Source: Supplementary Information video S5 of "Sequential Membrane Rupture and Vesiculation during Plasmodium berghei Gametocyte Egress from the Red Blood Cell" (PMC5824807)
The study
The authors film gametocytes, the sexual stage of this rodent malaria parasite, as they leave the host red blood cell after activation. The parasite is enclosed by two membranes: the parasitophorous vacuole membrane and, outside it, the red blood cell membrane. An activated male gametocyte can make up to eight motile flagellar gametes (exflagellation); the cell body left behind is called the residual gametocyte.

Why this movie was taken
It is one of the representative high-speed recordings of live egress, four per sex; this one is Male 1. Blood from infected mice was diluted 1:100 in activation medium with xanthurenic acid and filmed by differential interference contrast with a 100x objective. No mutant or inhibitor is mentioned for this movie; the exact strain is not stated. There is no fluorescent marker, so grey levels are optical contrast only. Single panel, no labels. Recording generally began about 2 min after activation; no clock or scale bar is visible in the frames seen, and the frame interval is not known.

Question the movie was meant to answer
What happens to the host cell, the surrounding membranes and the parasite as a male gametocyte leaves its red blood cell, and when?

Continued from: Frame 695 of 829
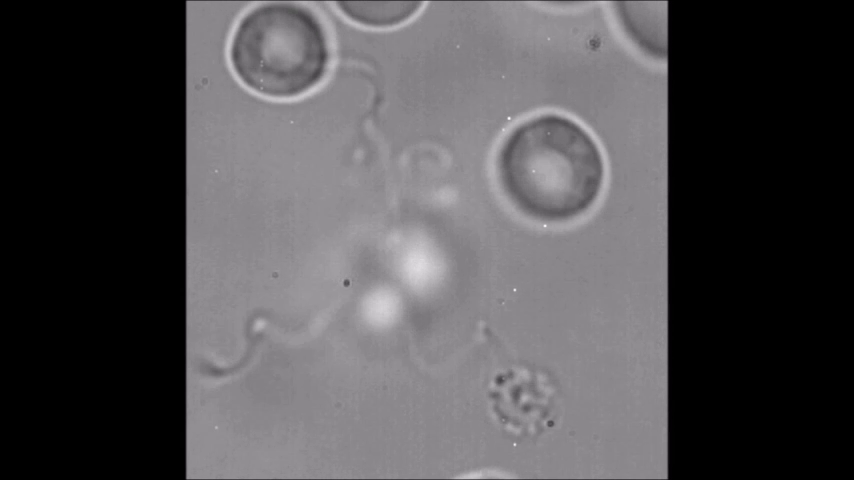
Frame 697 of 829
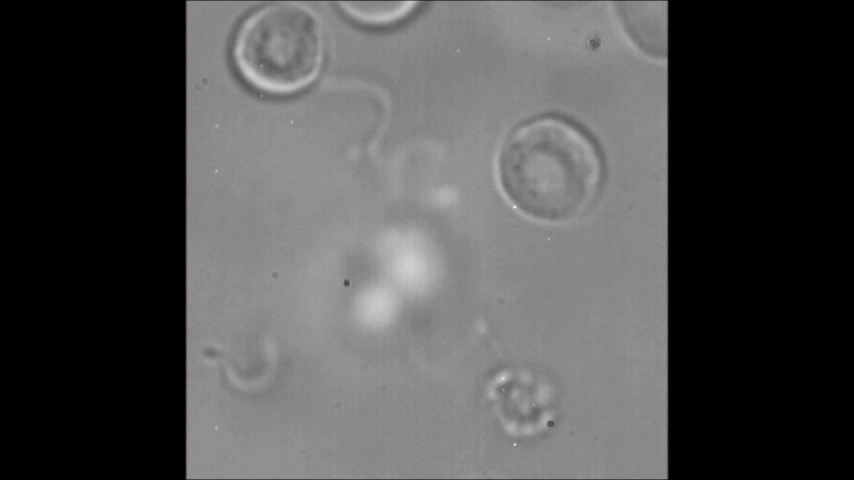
The male is still exflagellating, but the focal plane has jumped: every red cell and the second granular cell change contrast at once, so their new internal detail is not a biological response. For the same reason, the fading of the long flagellum's base, the partner's loop and the strand below the pale mass says nothing about gamete detachment.

Real bending continues alongside this. The long flagellum's outer part opens into a broad arch, and the opposite flagellum goes from an extended wave to a deep U, too large a change in path for defocus alone, so dynein-driven beating probably continues. The long flagellum still reaches the second red cell, but meets its edge at a different place. It may slide along the surface or touch it repeatedly, which slightly weakens the case for firm attachment at one point.

The small round profile stays nearly in place. The compact body shifts slightly, but defocus makes traction hard to judge.

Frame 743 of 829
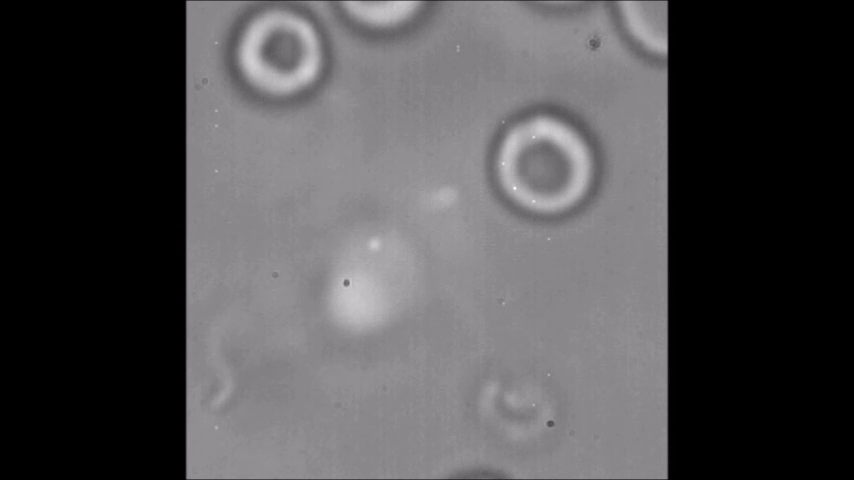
The male is still exflagellating, and the focus sweeping through its flagella reveals another beating segment. The small round profile near the body lengthens into a short rod, then a curved strand whose inner end carries a compact bead. The strand bends into a C and carries the bead across to the body's edge, so the profile was probably a flagellum coming into focus rather than a free vesicle. The bead may be a bleb at the flagellum's tip or a bend seen end-on; the strand's outer end lies near the base of the long flagellum, but whether they join is unclear.

The opposite flagellum goes from a U to an arch, shrinks to a compact hook, then extends as a long wave toward the complex. The long flagellum stays at the second red cell while straightening and bending, supporting adhesion, but that cell barely moves, so traction is not reinforced. Strands beneath the mass still bend toward the second granular cell.

Body and mass shift toward the opposite flagellum while neighbouring cells hold nearly still, probably through its pull. The final merging of body and mass, and the vanishing flagella, reflect defocus; no gamete visibly swims free.

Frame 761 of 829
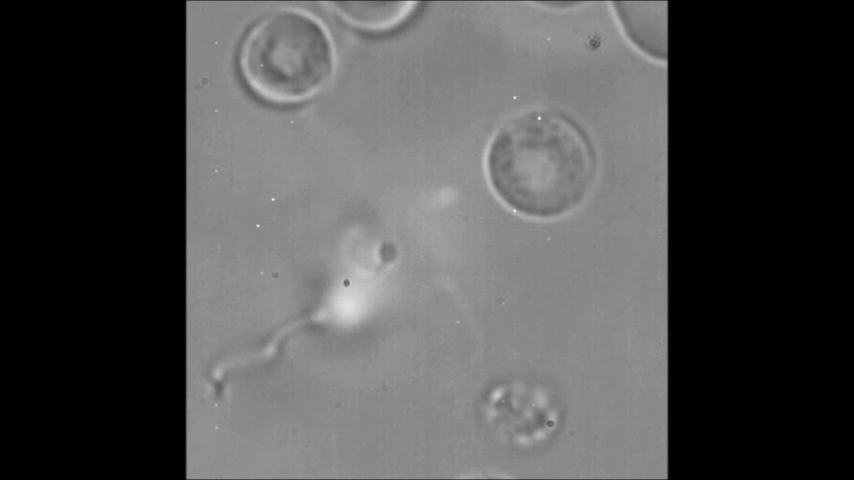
The male is still exflagellating, and its opposite flagellum now shows its clearest connection to the parasite. As focus sweeps back, this flagellum goes from a hook through a broad curve to a sharp bend close to the body, then opens into a long, gently kinked process that meets the body at a tapered point. Dynein-driven bending fits so rapid a change of path. The taper suggests a tether, possibly cytoplasm drawn out under tension, though overlap with the blurred body could mimic it. The body shifts only slightly toward the flagellum, so traction is weakly supported.

On the body's far side, a pale C-shaped lobe reappears and ends at a compact dark sphere. Their arrangement repeats the curved strand and its terminal bead, and the bead stayed in view as a bright spot through the defocus, so lobe and sphere are probably that same flagellum rather than a separate vesicle and membrane remnant. Faint strands remain by the second red cell and toward the second granular cell, so their earlier disappearance was defocus. The red cells' changing interiors are also optical. No gamete visibly swims free, and the second granular cell extends no flagella.

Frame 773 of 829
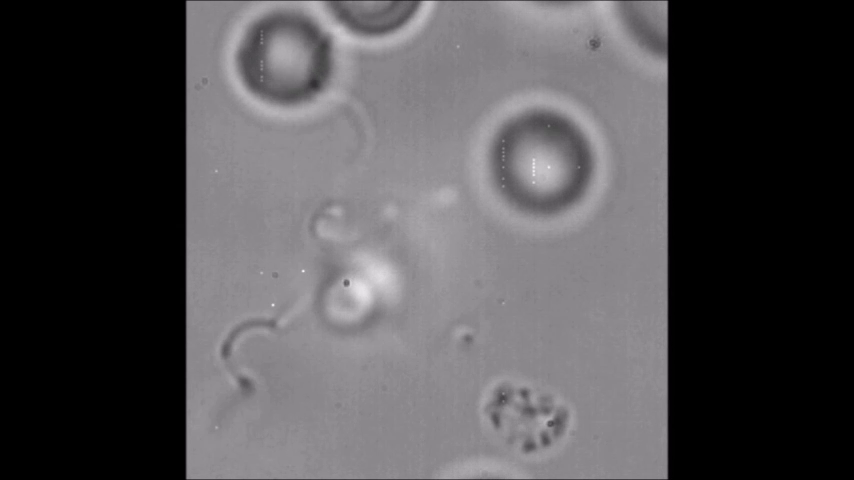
The male is still exflagellating on three sides, and its long flagellum is again clearly engaged with the second red cell. The flagellum goes from a sharp kink to a nearly straight shaft and then an arch, as dynein-driven bends reshape it, while its outer end stays at that cell. A dark spot appears late at the contact and moves along the cell's edge, favouring a sliding tip or local indentation over one fixed attachment. The red cell barely moves, so this gives no new evidence of traction.

The opposite flagellum curls and reopens, and a strand again leads from it toward the body, supporting a tether, though no taper now reaches the body. The strand toward the second granular cell shortens to a small profile, probably by leaving focus; detachment is not shown.

Focus is still changing, as the red cells' altered contrast shows. The dark sphere fades with it, while the pale lobe resolves into a hook, possibly a coiled flagellum or membrane remnant. No gamete visibly swims free.

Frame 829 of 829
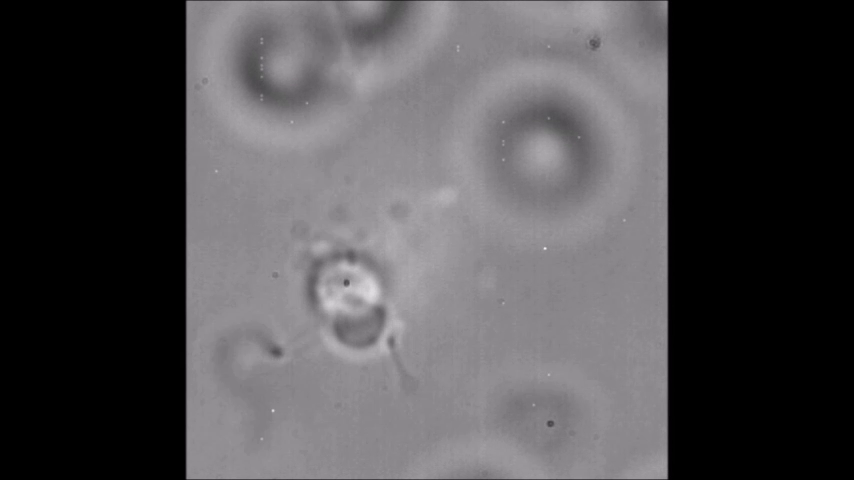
The male ends the recording still exflagellating from a residual body that has outlived its host cell's breakdown. Focus now reaches the complex, which lies at a different depth from the blurring red cells. A round, granular body, probably the residual gametocyte, overlaps a smooth, granule-free lobe, probably the former pale mass. The lobe's clear boundary supports a membrane-bound compartment, either resealed host or vacuole membrane or extruded parasite cytoplasm. Its apparent change from sphere to cap is largely optical, but late on it swings slightly around the body as flagella beat nearby, so pulling is plausible.

The opposite flagellum repeatedly joins the granular body's edge at one place while the rest of it sweeps through waves, hooks and a hairpin, the best evidence yet for a lasting tether. A strand beside the smooth lobe also bends and straightens. Another strand moves between two red cells, so contact is not confined to one.

Small round profiles stay clustered at the body's pole while the flagella keep moving, so most are probably vesicles rather than flagella crossing focus. In other *P. berghei* work the vacuole membrane vesiculates during egress (PMC7349110), but here their membrane of origin is unknown. The movie shows escape and sustained beating, but no clear gamete release, and never resolves vacuole membrane rupture separately.

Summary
An activated male gametocyte assembles axonemes inside two enclosing membranes. Other work shows that secreted proteins open these membranes so flagellar gametes can emerge. The frame interval is not given, so times are frame numbers. A companion movie plays at about 30 frames per second; if this one does too, in real time, it lasts roughly 28 s and the first flagellum appears after about 10 s.

At frame 1 the male nearly fills a pale, round host. Over frames 1–281 its contents churn while neighbouring red cells barely move, probably because axonemes beat under confinement. From about frame 193 a smooth, granule-free pocket lies beside the granular body. The host keeps its size and still holds them. Its outline turns angular and knobbly at about 293–315, and at about 319 the first flagellum projects while the outline still wraps the rest. By 375 the granular body has drawn apart from the pocket, now a separate lobe. From then to frame 829 at least four flagella beat with independently changing bends, linked to the cell complex, shifting it and repeatedly touching red cells. At the end, a granular body, probably the residual gametocyte, overlaps a smooth lobe, with small vesicle-like profiles at its pole. No gamete clearly swims free.

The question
The movie answers this partly. It clearly shows internal movement before egress (frames 1–281), then host deformation (293–315), flagellar exit through a local opening (about 319) and loss of the host outline afterwards. Both membranes must be open by 319, at least there. It does not show when the vacuole membrane opened. Other work finds that it opens before the red cell membrane (PMC8853644) and that males need the perforin PPLP2 to rupture the latter (PMC7349110). Host swelling, reported before vacuole rupture in *P. berghei* (PMC8853644), is not seen, so it may have preceded the recording. Beating probably helped tear the host, but prior chemical weakening is equally compatible. A companion recording is described as rupturing its red cell membrane before flagella leave, so one cell cannot establish a general sequence.

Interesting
The host is already pale at frame 1, long before its rim fails. Haemoglobin may leak through early pores, or the parasite may have consumed it. The pallor is fairly certain, its cause is not. Filming from before activation with a fluorescent cytosolic tracer and labelled membranes, in wild type and perforin-like-protein mutants, would separate these.

The long flagellum stays with the second red cell through repeated beats. That cell moves about an eighth of its diameter toward the male between frames 655 and 673, while others barely move, and slightly more by 695. This may be adhesion with traction, and exflagellating males do bind red cells (PMC6175877), but later sliding and little movement weaken it; confidence is moderate for contact and low for traction. Flow-controlled imaging, optical tweezers and receptor-stripped red cells could test it.

The smooth pocket inside the host becomes the lobe at 375 and may be the lobe at 829, though it was out of focus between. It could be resealed host or vacuole membrane, or extruded cytoplasm. Its boundary is clear, its identity unknown. Separate labels for red cell membrane, vacuole membrane and parasite cytoplasm, imaged in three dimensions, would identify it.

